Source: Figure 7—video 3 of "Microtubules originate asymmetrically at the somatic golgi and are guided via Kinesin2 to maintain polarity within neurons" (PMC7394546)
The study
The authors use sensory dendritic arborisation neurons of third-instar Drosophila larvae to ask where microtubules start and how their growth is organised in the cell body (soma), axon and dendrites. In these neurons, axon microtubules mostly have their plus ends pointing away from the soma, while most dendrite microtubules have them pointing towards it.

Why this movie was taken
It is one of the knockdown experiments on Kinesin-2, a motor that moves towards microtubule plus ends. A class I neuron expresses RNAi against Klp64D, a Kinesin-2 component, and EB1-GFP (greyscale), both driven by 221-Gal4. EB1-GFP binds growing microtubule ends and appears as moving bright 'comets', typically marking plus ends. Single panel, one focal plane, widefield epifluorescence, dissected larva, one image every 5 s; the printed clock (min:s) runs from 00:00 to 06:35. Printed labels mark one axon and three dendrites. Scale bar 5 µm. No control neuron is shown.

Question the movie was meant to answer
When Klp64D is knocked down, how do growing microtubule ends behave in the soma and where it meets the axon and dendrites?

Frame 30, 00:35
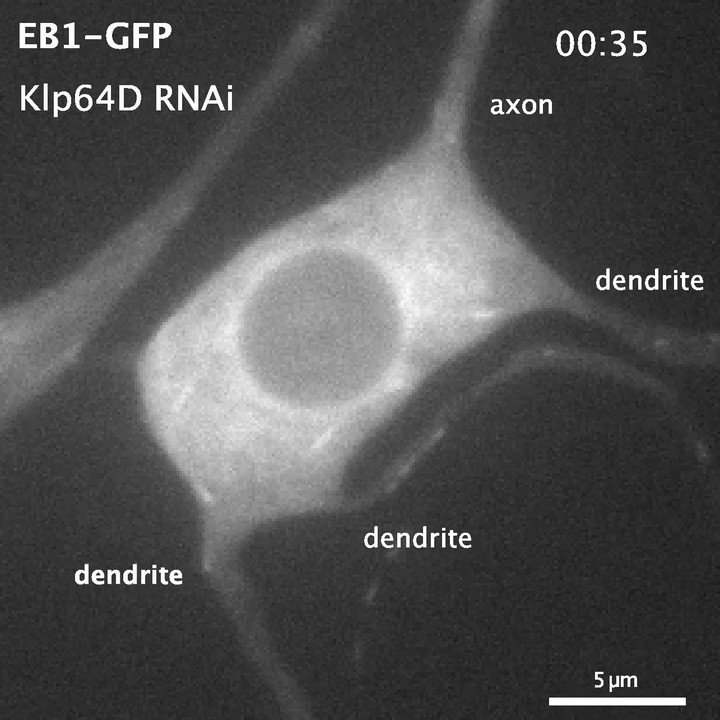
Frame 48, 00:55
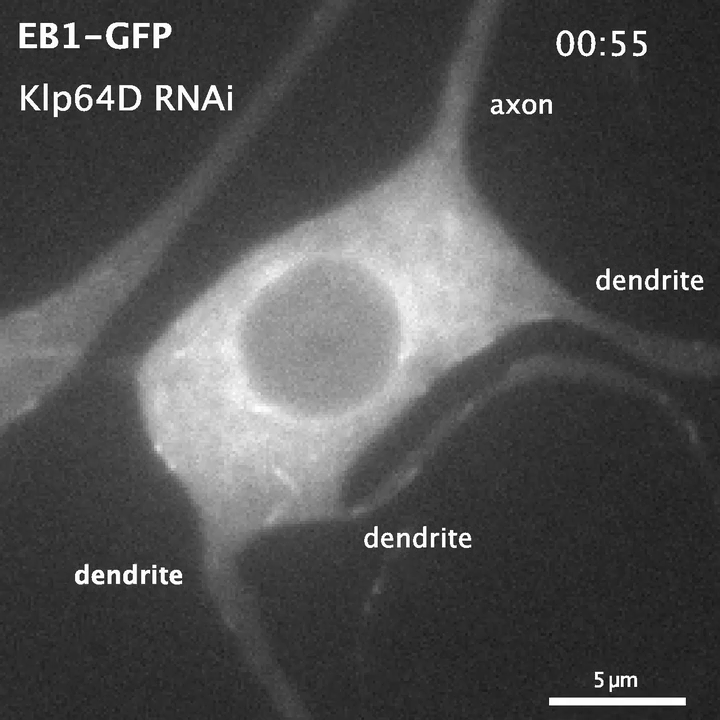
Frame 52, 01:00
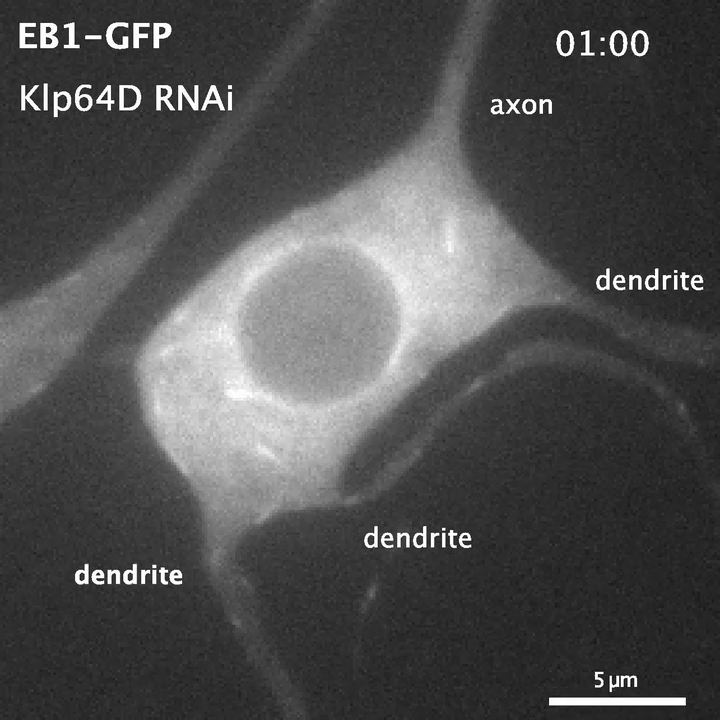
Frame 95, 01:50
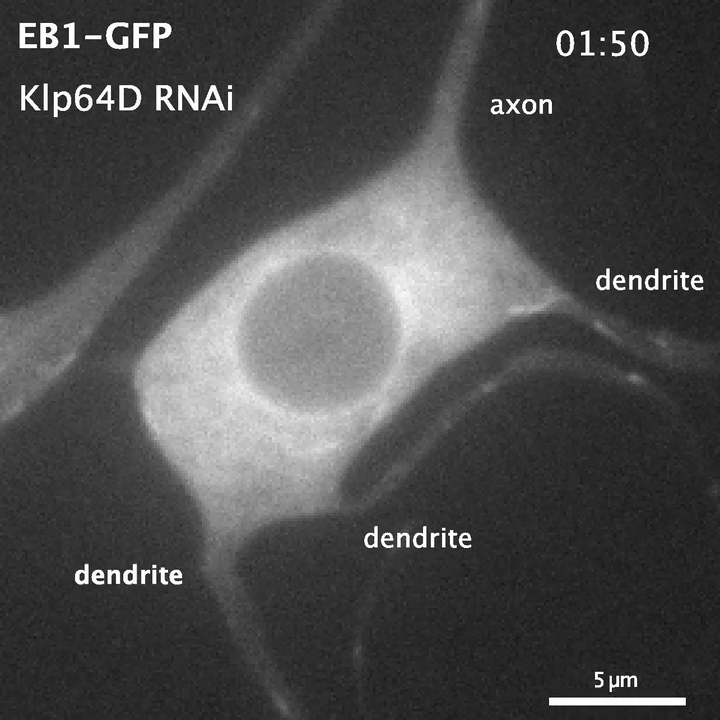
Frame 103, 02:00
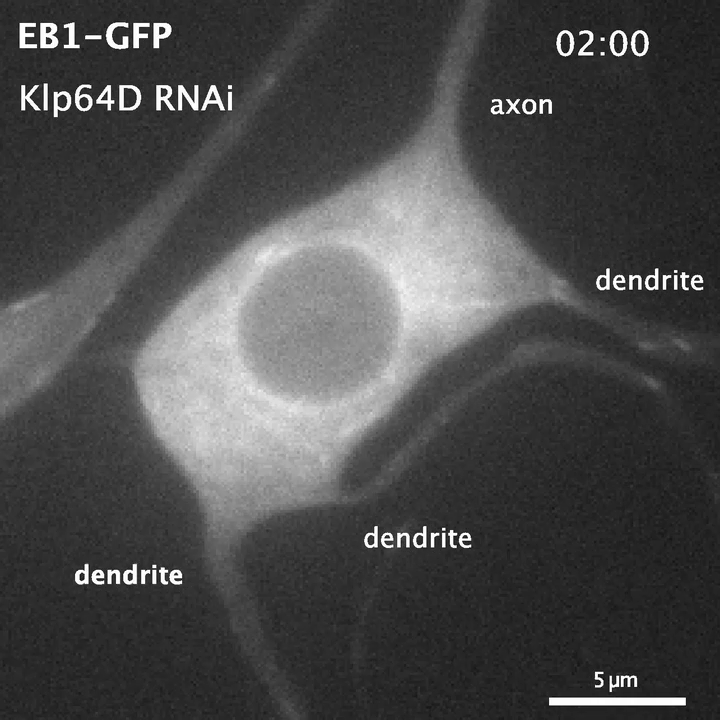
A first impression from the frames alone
Every labelled dendrite carries sustained outward plus-end growth alongside surviving inward growth. Seen: outward EB1 tips are followed for several micrometres in the lower-left shaft (00:25-01:50 and 03:00-03:40), the upper dendrite (03:05-04:05) and the middle dendrite (about 04:50-06:20). Inward tips still reach the soma from all three. The summary's tally of tracks over 1 µm is 21 outward and 17 inward, against 0 and 8 in the companion control. Background: most dendritic microtubules should point plus ends toward the soma. Inference: Klp64D loss adds an opposing population without erasing the normal one, so the two may be maintained separately. One neuron cannot give a frequency.

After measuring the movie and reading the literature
Kinesin-2 knockdown gives dendrites two-way microtubule growth
In one fly sensory neuron with the motor Kinesin-2 knocked down, growing microtubule tips run both outward and inward in all three labelled dendrites, a defect that the source paper already reports.

Sensory dendrites of fly larvae normally hold microtubules whose growing plus ends point to the soma. The reader claimed that a Klp64D-depleted neuron shows outward growth in every labelled dendrite while inward growth survives, and inferred that loss of the motor adds one population without erasing the other.

The deciding test of that inference, blind scoring of many neurons per genotype, cannot be run with one neuron each. The nearest test I could run came out against it: inward flux is 0.30 in this neuron and 0.22 in a Kap3 neuron, against 0.89 in the control. Adding noise to the control lowered its value only to 0.69-0.81. Cell-to-cell variation may still explain it.

The observation holds. After reducing the file to 80 distinct registered images, kymographs show lines of both slopes in 3 of 3 labelled dendrites of this one neuron. Tracks marked by eye and tested against time-shuffled data leave 19 outward and 16 inward; three outward marks failed. The reader's named examples are real, and lower-left comets can be followed frame by frame. The axon of the same cell is outward only. The upper dendrite is weakest: inward growth dominates its first half and outward its second, so 'alongside' is true over the movie rather than at each moment.

The one measurable control neuron gave 0 outward and 14 inward; the one Kap3 neuron gave 14 and 5. That Kinesin-2 loss is the cause comes from the paper's pooled data, not from this movie.

The paper already reports the effect. Figure 7F shows anterograde comets in proximal dendrites rising from 11.1% to 63.6% after Kap3 knockdown, and the text cites this video for 56 of 80 Klp64D comets entering dendrites they approach. Per movie, its Kap3 numbers imply 2.2 to 23.9 outward and 17.2 to 13.7 inward (my arithmetic, durations unstated), so mainly addition with some loss. PMC5940173 credits the mixed polarity after Kap3 loss to Mattie 2010, which I could not open. Only a single-neuron direction count for Klp64D is left as new.

One lead remains. Fourteen of 19 outward tracks were first seen 2.5 µm or more along the path, and for the 12 not present at time zero, 11 showed no clear signal when traced back. They may begin in the dendrite, but focus, pauses or regrowth of earlier entrants fit too. Figures 6, 7 and 8 and the reporting form were viewed; the source-data tables were unavailable.

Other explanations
1) Drift or mislinked spots: against, drift <=2 px, tracks 1-8 µm, same-cell axon outward only; under 2%. 2) Misidentified process (the looping one): two other shafts joining the soma directly show both directions; under 5% for the whole finding. 3) Variation between neurons: paper's control is 11.1% anterograde over 13 movies, against 54% (19/35) here; but no spread per neuron is available; about 5%. 4) Off-target RNAi, Dicer-2 or the control carrying gamma-tubulin-37C RNAi: a second subunit, Kap3, agrees, no rescue shown; about 5%. 5) For the flux difference only, normal variation in comet number between cells: cannot be excluded with one neuron each.

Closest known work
PMC7394546 (opened): nearest; same experiment and conclusion, with dendrite direction quantified for Kap3 rather than Klp64D. Left as new: only a single-neuron direction count for Klp64D. PMC5940173 (opened): says Kap3 RNAi causes mixed polarity in ddaE dendrites, citing Mattie 2010, and names Klp64D as a Kinesin-2 motor subunit. PMC7067398 (opened): about 10% plus-end-out in ddaE controls, about 25% after gamma-tubulin23C loss; a different gene. PMC3035180 (Mattie 2010, not available) and PMC5093339 (Weiner 2016, not available): known only by title and through citing papers.

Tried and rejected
Automatic component tracker: real and shuffled counts alike, discarded. Oriented-filter pixel fractions: control lower dendrite gave 0.19 outward with a high shuffle null, so supporting only. Marks failing the p<=0.01 test: 3 in the main movie (2 in a check), 4 in the control, 9 in Kap3. Figure 6 video 1 not measured (drift, dim dendrites). Thin lower-right process left out, identity unclear.

